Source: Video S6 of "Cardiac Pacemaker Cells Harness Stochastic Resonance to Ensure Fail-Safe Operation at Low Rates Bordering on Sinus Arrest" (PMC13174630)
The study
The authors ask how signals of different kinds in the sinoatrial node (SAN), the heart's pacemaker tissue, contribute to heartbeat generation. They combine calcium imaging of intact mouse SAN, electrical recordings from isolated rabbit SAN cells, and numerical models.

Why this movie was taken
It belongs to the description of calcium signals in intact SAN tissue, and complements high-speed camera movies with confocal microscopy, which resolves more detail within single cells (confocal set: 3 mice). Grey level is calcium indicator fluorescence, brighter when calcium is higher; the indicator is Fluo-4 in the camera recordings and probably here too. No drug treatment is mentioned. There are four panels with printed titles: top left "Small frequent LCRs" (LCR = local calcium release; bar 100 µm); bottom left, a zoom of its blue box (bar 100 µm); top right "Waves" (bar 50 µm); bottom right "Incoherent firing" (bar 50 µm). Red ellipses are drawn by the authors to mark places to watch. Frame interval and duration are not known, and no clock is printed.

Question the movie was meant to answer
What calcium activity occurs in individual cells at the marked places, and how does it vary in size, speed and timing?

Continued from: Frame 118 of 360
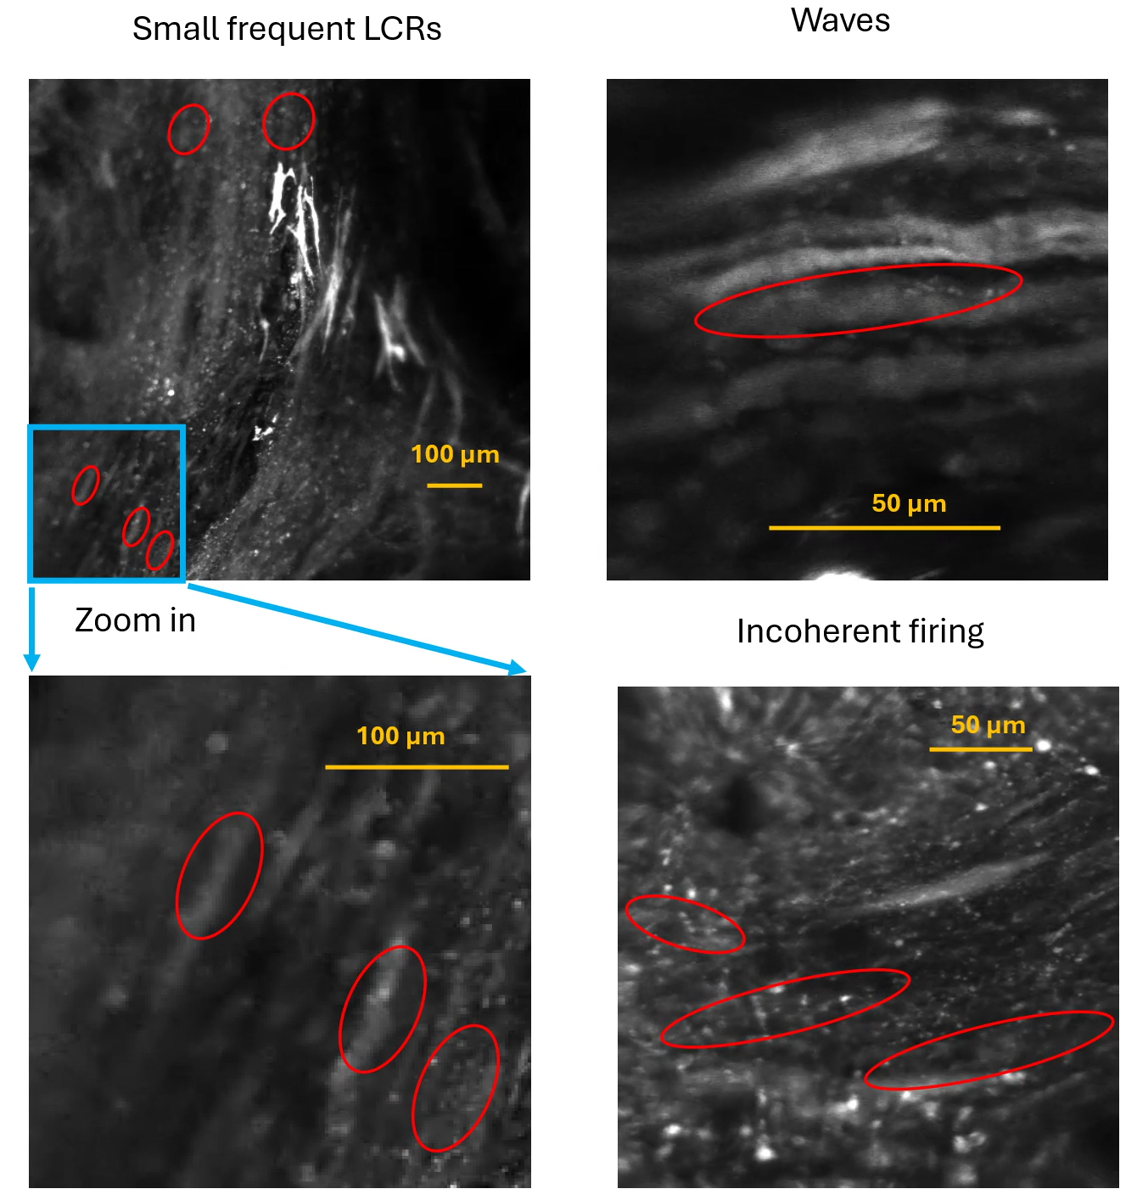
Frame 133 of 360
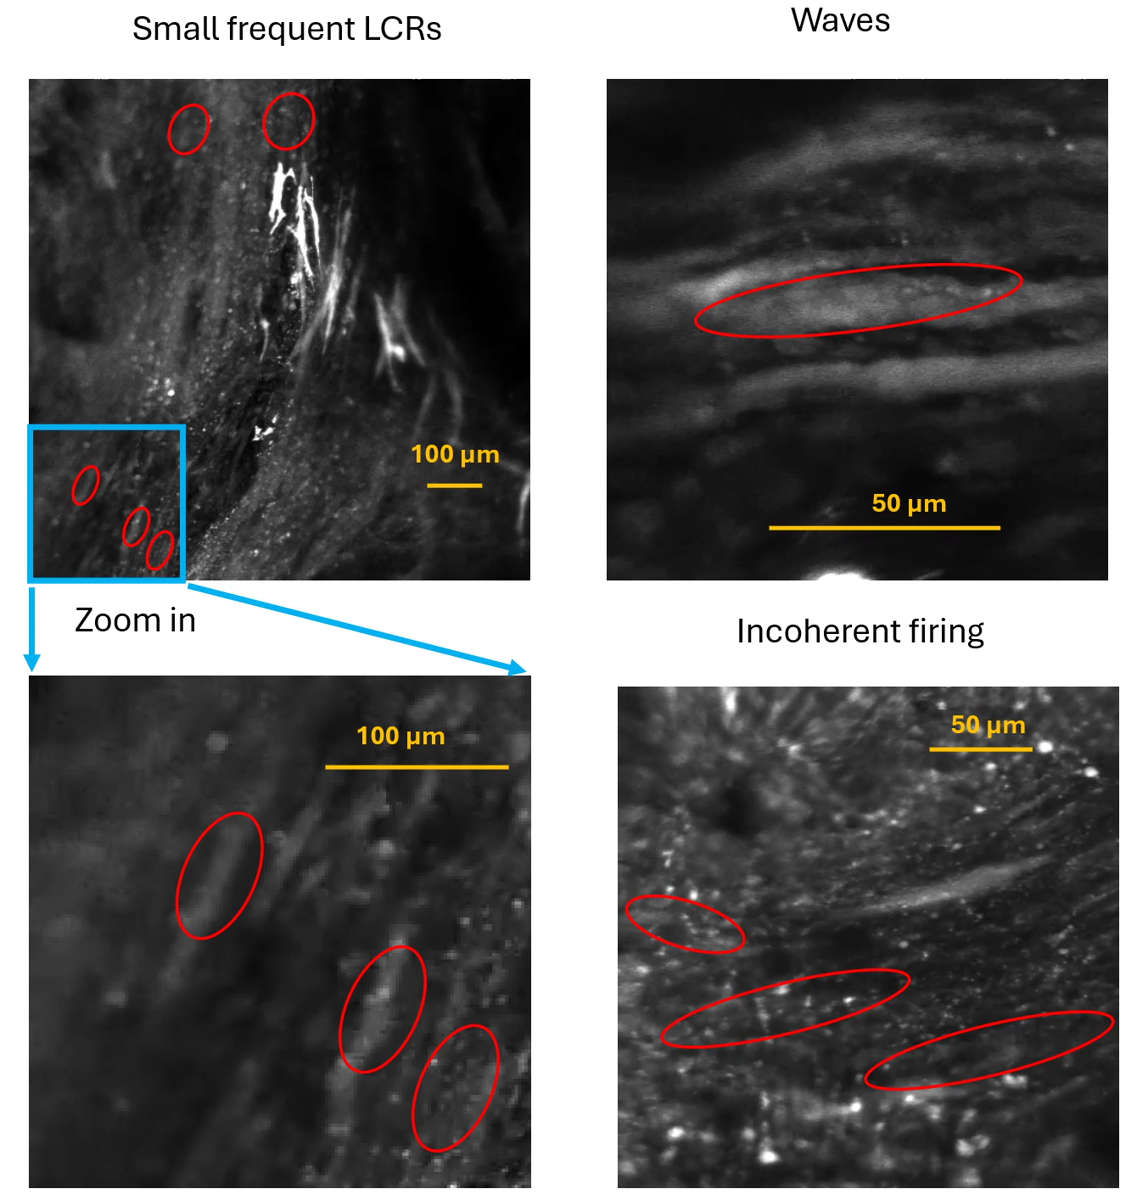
The marked wave cell ends its quiet period with a new leftward wave. The cell was dark throughout, then its middle and right part lit while its left end stayed dark, and now the signal has reached the left end. This fits refilled stores letting one release site ignite the next. In the thin cell along its upper edge, the lit stretch has shrunk from the right to the left end, so calcium is probably being cleared behind that older wave. The long cell below has brightened from its right side, while the uppermost cell, after partly recovering, dimmed over the last few images. Each cell still appears to follow its own cycle.

In the incoherent-firing tissue, the right-hand cell lit with its band and both went dark, while the middle cell showed no clear transient. The glow in the band's lower edge just before was therefore probably the start of this joint event, caught partway through a scan. The left end of the left marked cell then brightened briefly, by about a third, as it did after this joint event in earlier passes of the loop.

In the LCR zoom, the spot-like release in the right marked cell and the sideways distortion that follows it are replayed once more.

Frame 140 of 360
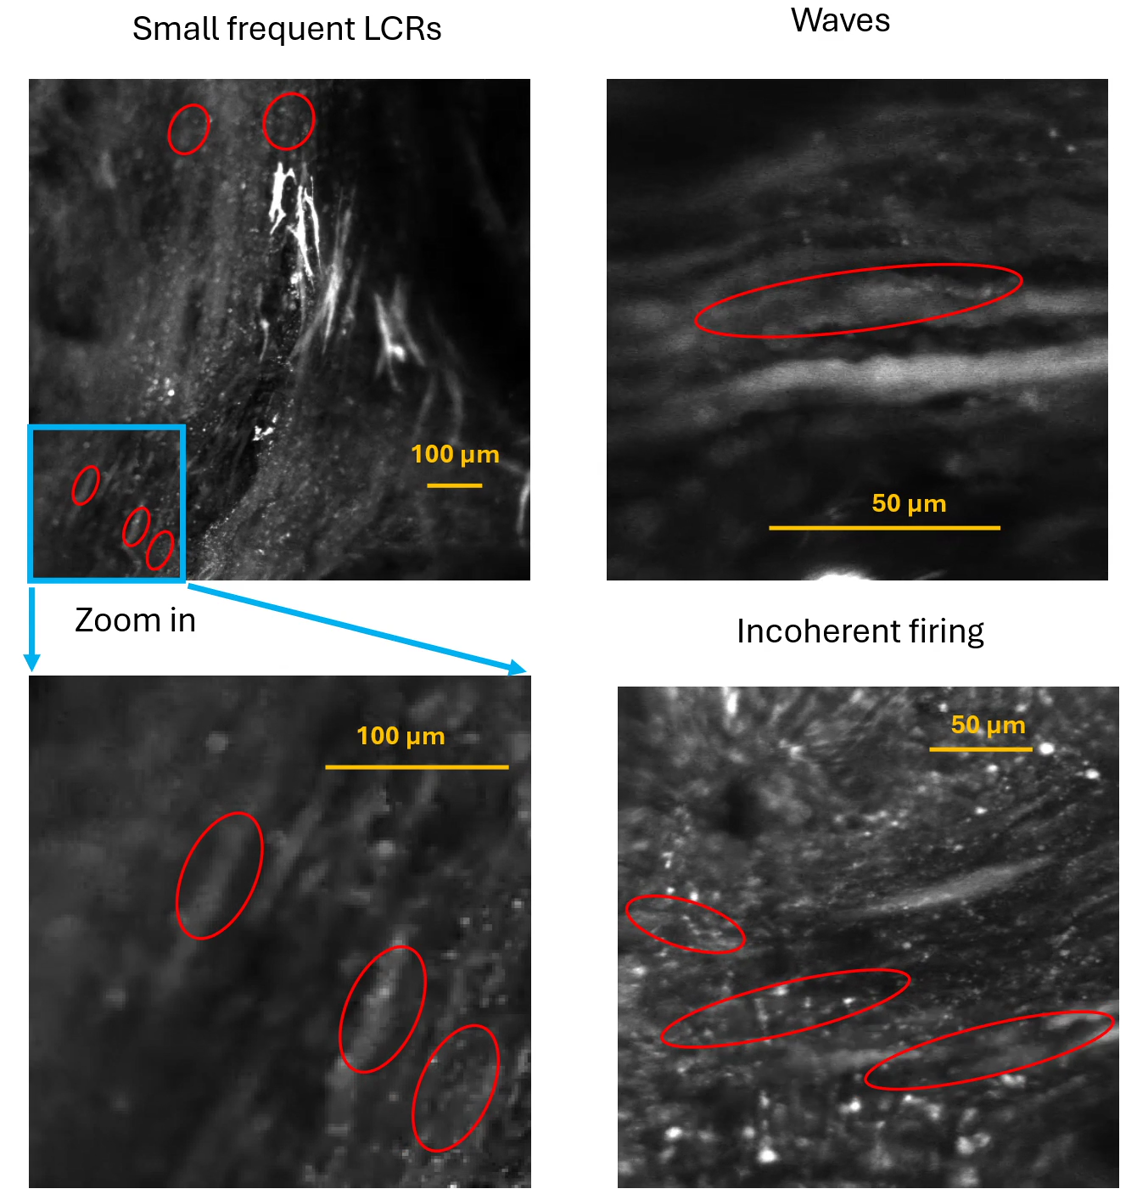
The marked wave cell ends its release unevenly: the stretch just inside its left end, which the wave reached last, is the first to go dark, while the middle and right part stay bright longer and are now fading too. If calcium were simply cleared in the wave's wake, the right side should have dimmed first. Release probably lasts longer or repeats there, or the left end releases less and clears faster. The strand to its right brightens as the marked cell fades, and the thin cell's left end dims. The long cell below brightens along most of its visible length, still on its own schedule. These images match those shown at the start of the movie, so the wave clip appears to have come round to its beginning.

In the incoherent-firing tissue, the middle cell lights in its central-left part and goes dark before the right-hand cell and its band light together. This is the same pair of images seen near frames 29 to 36 and 83 to 90, so it shows once more that the middle cell can fire separately but adds no new order.

The LCR zoom shows no local release in this interval.

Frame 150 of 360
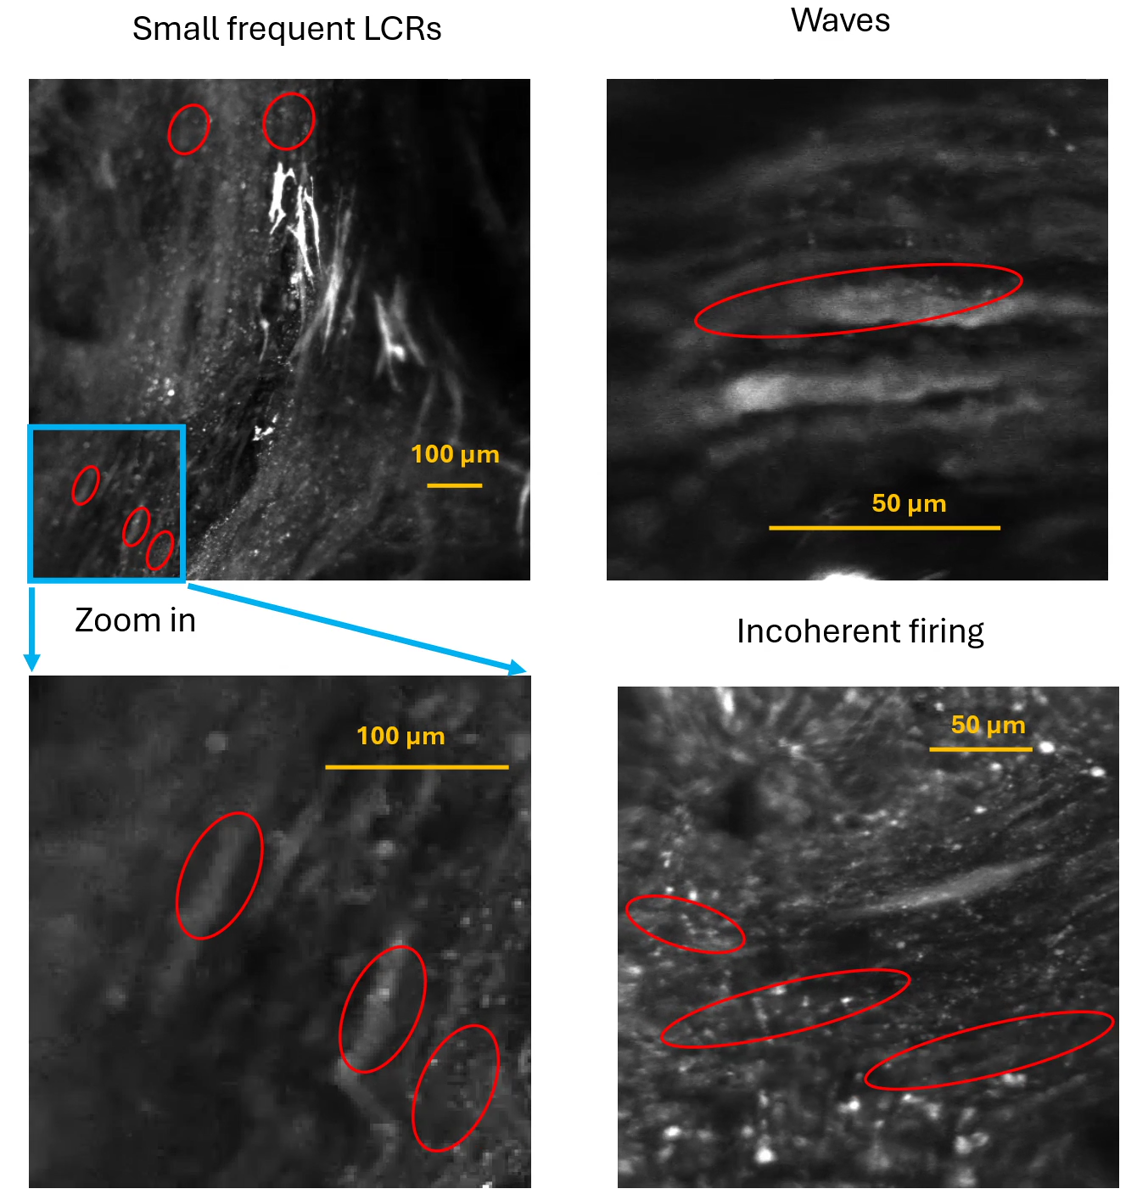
The long cell below the marked one sends a wave leftward, and the marked cell begins a new release soon after its last. The long cell was first lit through its right and middle, then out to its left end; now its right side has dimmed while the left end forms the brightest spot, with clearance following behind the front. The marked cell went dark throughout, then its middle and right half lit while its left end stayed dark, as at the start of its previous wave. It was dark for only about one confocal image, whereas it had stayed dark for at least eight images before the clip's restart. Store refilling or ryanodine-receptor recovery therefore probably varies from cycle to cycle. All of this repeats frames 23 to 31, so it is the same wave shown again and does not by itself show a preferred starting side.

In the incoherent-firing tissue, the right-hand cell and its band went dark together, and all three marked cells are now quiet.

In the LCR panels, the bands of sideways distortion recur at the loop's usual places, and no local release is seen in this interval.

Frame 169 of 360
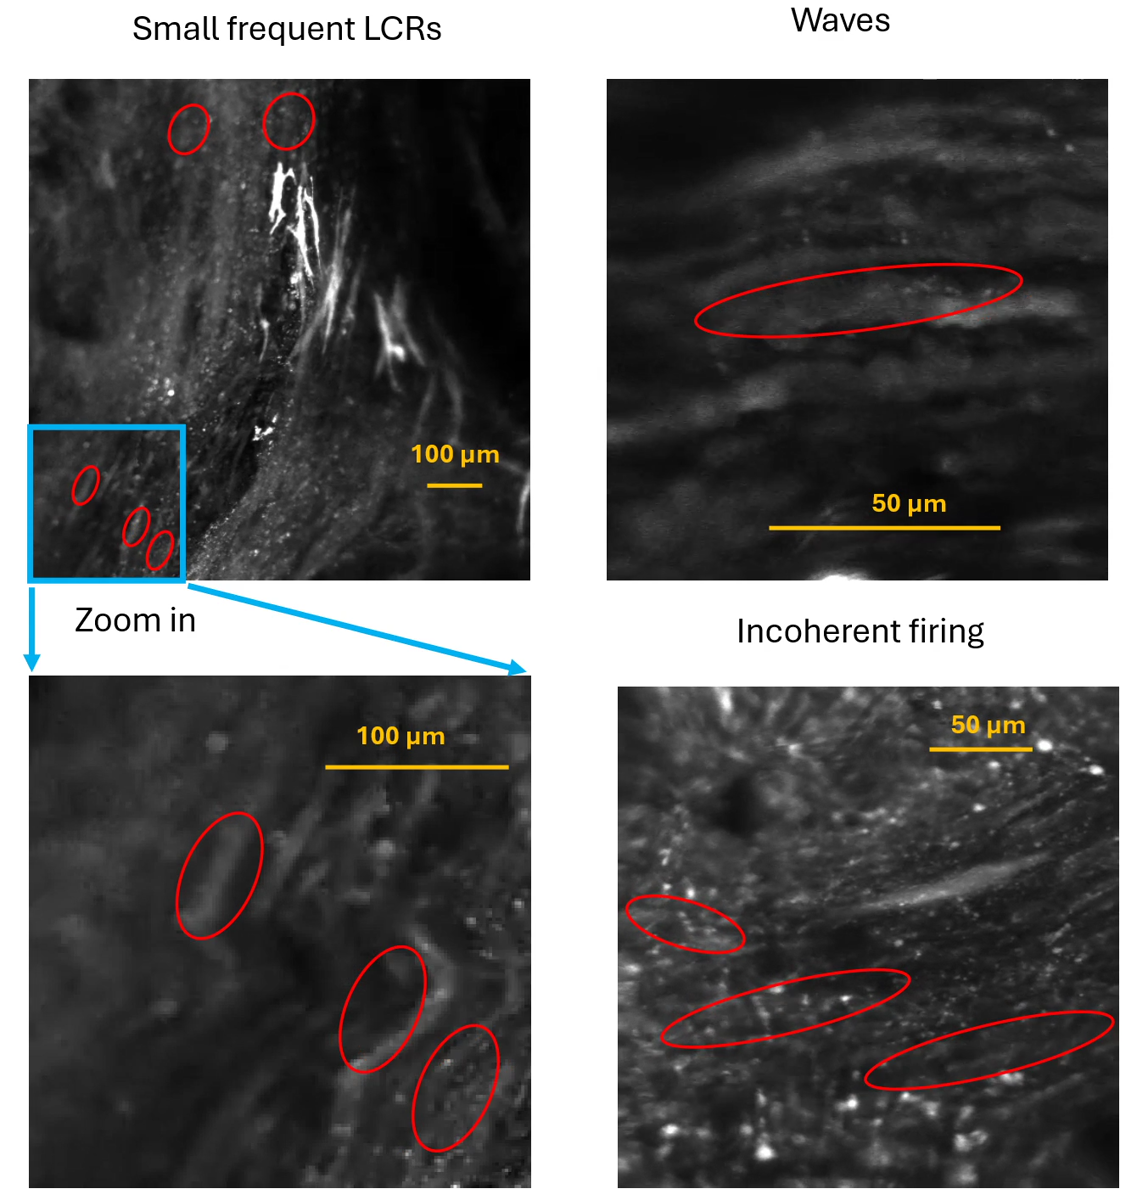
The marked wave cell carries two leftward waves in quick succession and then falls quiet. The first reached the left end as the right side dimmed; the left end then faded while the middle and right brightened again, and the left end lit a second time before the whole cell went dark. A left end that dims first can thus mark the gap between two waves, with repeated release from the right or middle, rather than a fixed regional difference. The strand to its right lights only after the cell darkens. The long cell below sends its wave out along its left end, dims, then flares again at its earlier bright spot, so it too probably re-releases. The uppermost cell brightens slightly and separately. These are the events of frames 33 to 52 shown again.

In the incoherent-firing tissue, the right-hand cell and its band fire together and darken before the middle cell lights, with its bright zone shifting left as it fades. This is the looped sequence again; it still shows that the two can fire separately.

The LCR overview replays its paired spot-like releases, and the zoom replays the release in the right marked cell just before the sideways distortion.

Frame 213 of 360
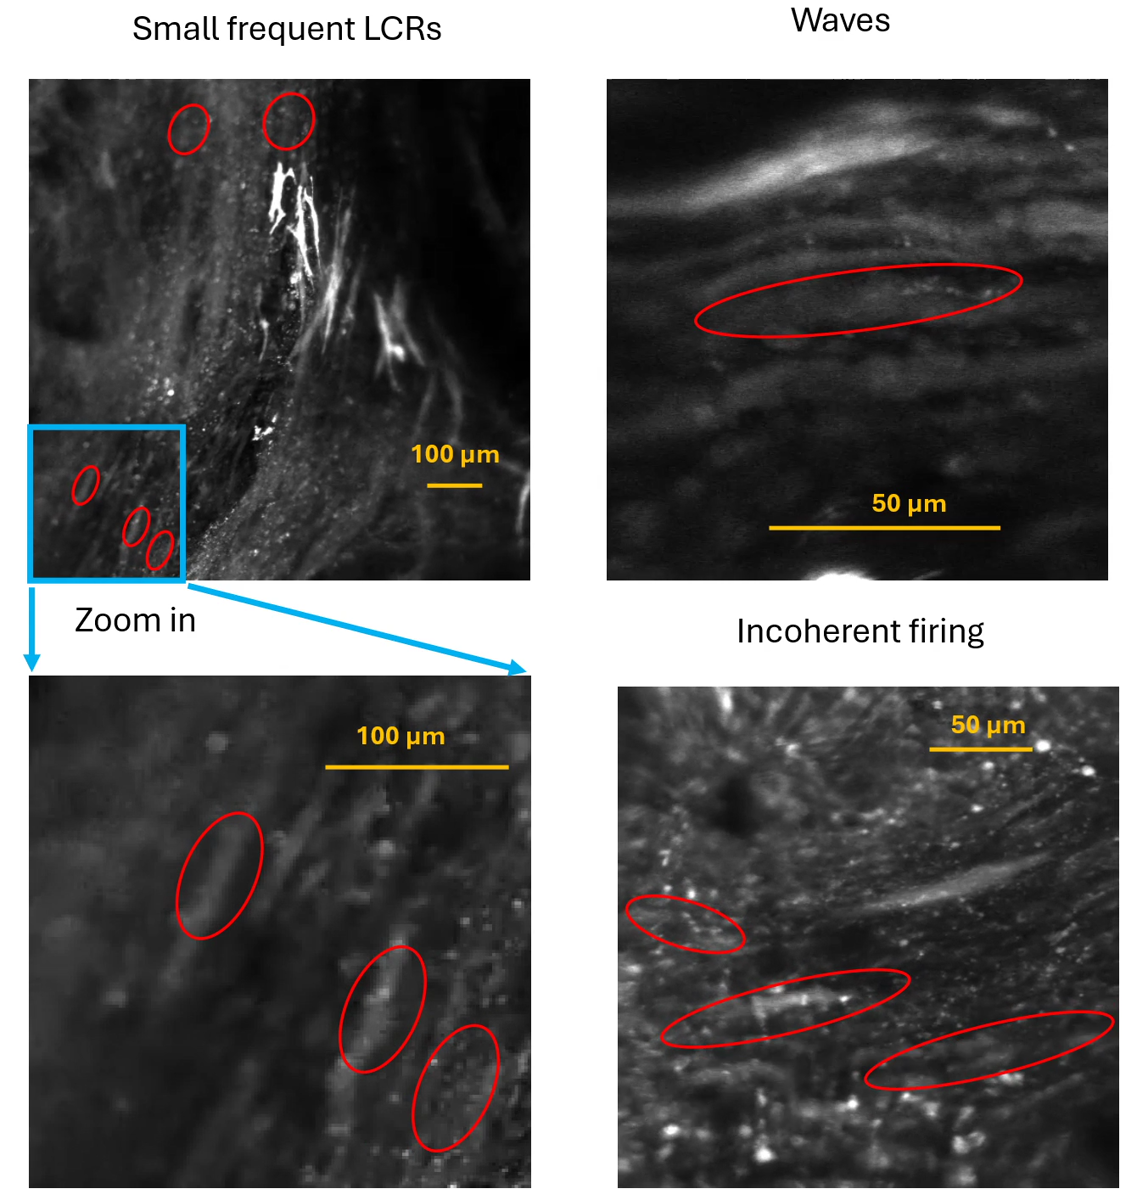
The marked wave cell releases calcium once more and falls quiet. As the strand to its right darkened, the middle of the cell lit first, then its left end together with a patch right of the middle, then faintly a patch left of the middle: another leftward wave with a weaker one behind it. After the cell went dark, the strand above and to the right lit, then dipped and recovered twice. Now the uppermost cell is bright along its visible length, but it appears in one image as the background steps up, where the clip probably restarts, so its place in the sequence is not established.

Wave events now recur image for image about 117 frames after their first showing, which independent oscillators would not do; the wave clip is looped and each repeat is the same observation.

In the incoherent-firing tissue, the right-hand cell and its band fired three times, at unequal gaps, and the middle cell twice. After one right-hand event the left end of the left marked cell brightened instead, and the middle cell's first firing came just before the next. This is the 53-frame loop, so it cannot be read as a sustained alternation.

The LCR overview buckled and straightened again, and both LCR panels replayed their spot-like local releases.

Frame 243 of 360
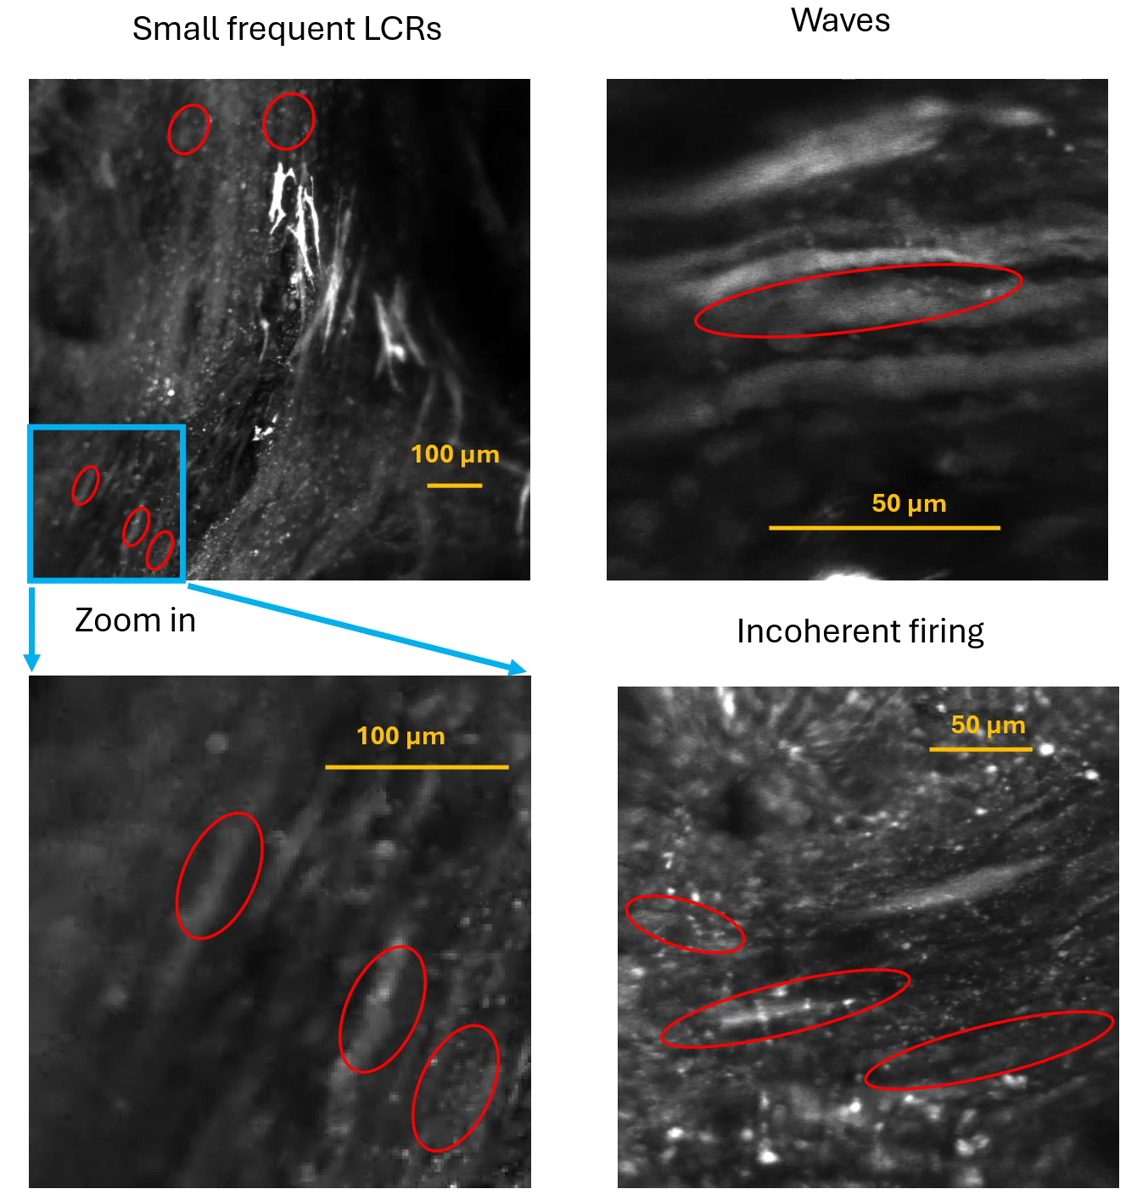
The marked wave cell stays quiet while a leftward wave passes along its upper neighbour, then begins releasing calcium itself. The strand to the upper right brightens first and the signal spreads into the thin cell, which remains lit as the strand dims, so clearance follows the front only slowly. The marked cell's middle and right half then light while its left end is still dark, and the long cell below brightens alongside. This succession matches frames 95 to 127 image for image. It is therefore one event seen twice, not evidence for a fixed firing order or release site.

In the incoherent-firing tissue, the middle cell fades with its bright zone shifting left, the right-hand cell and its band fire briefly together, the left end of the left marked cell brightens, and the middle cell lights again. The order is that of every earlier pass of the loop, so it says nothing new about relative rates.

The zoom replays the reversible sideways distortion, and near the end the marked sites in the overview replay their spot-like releases.

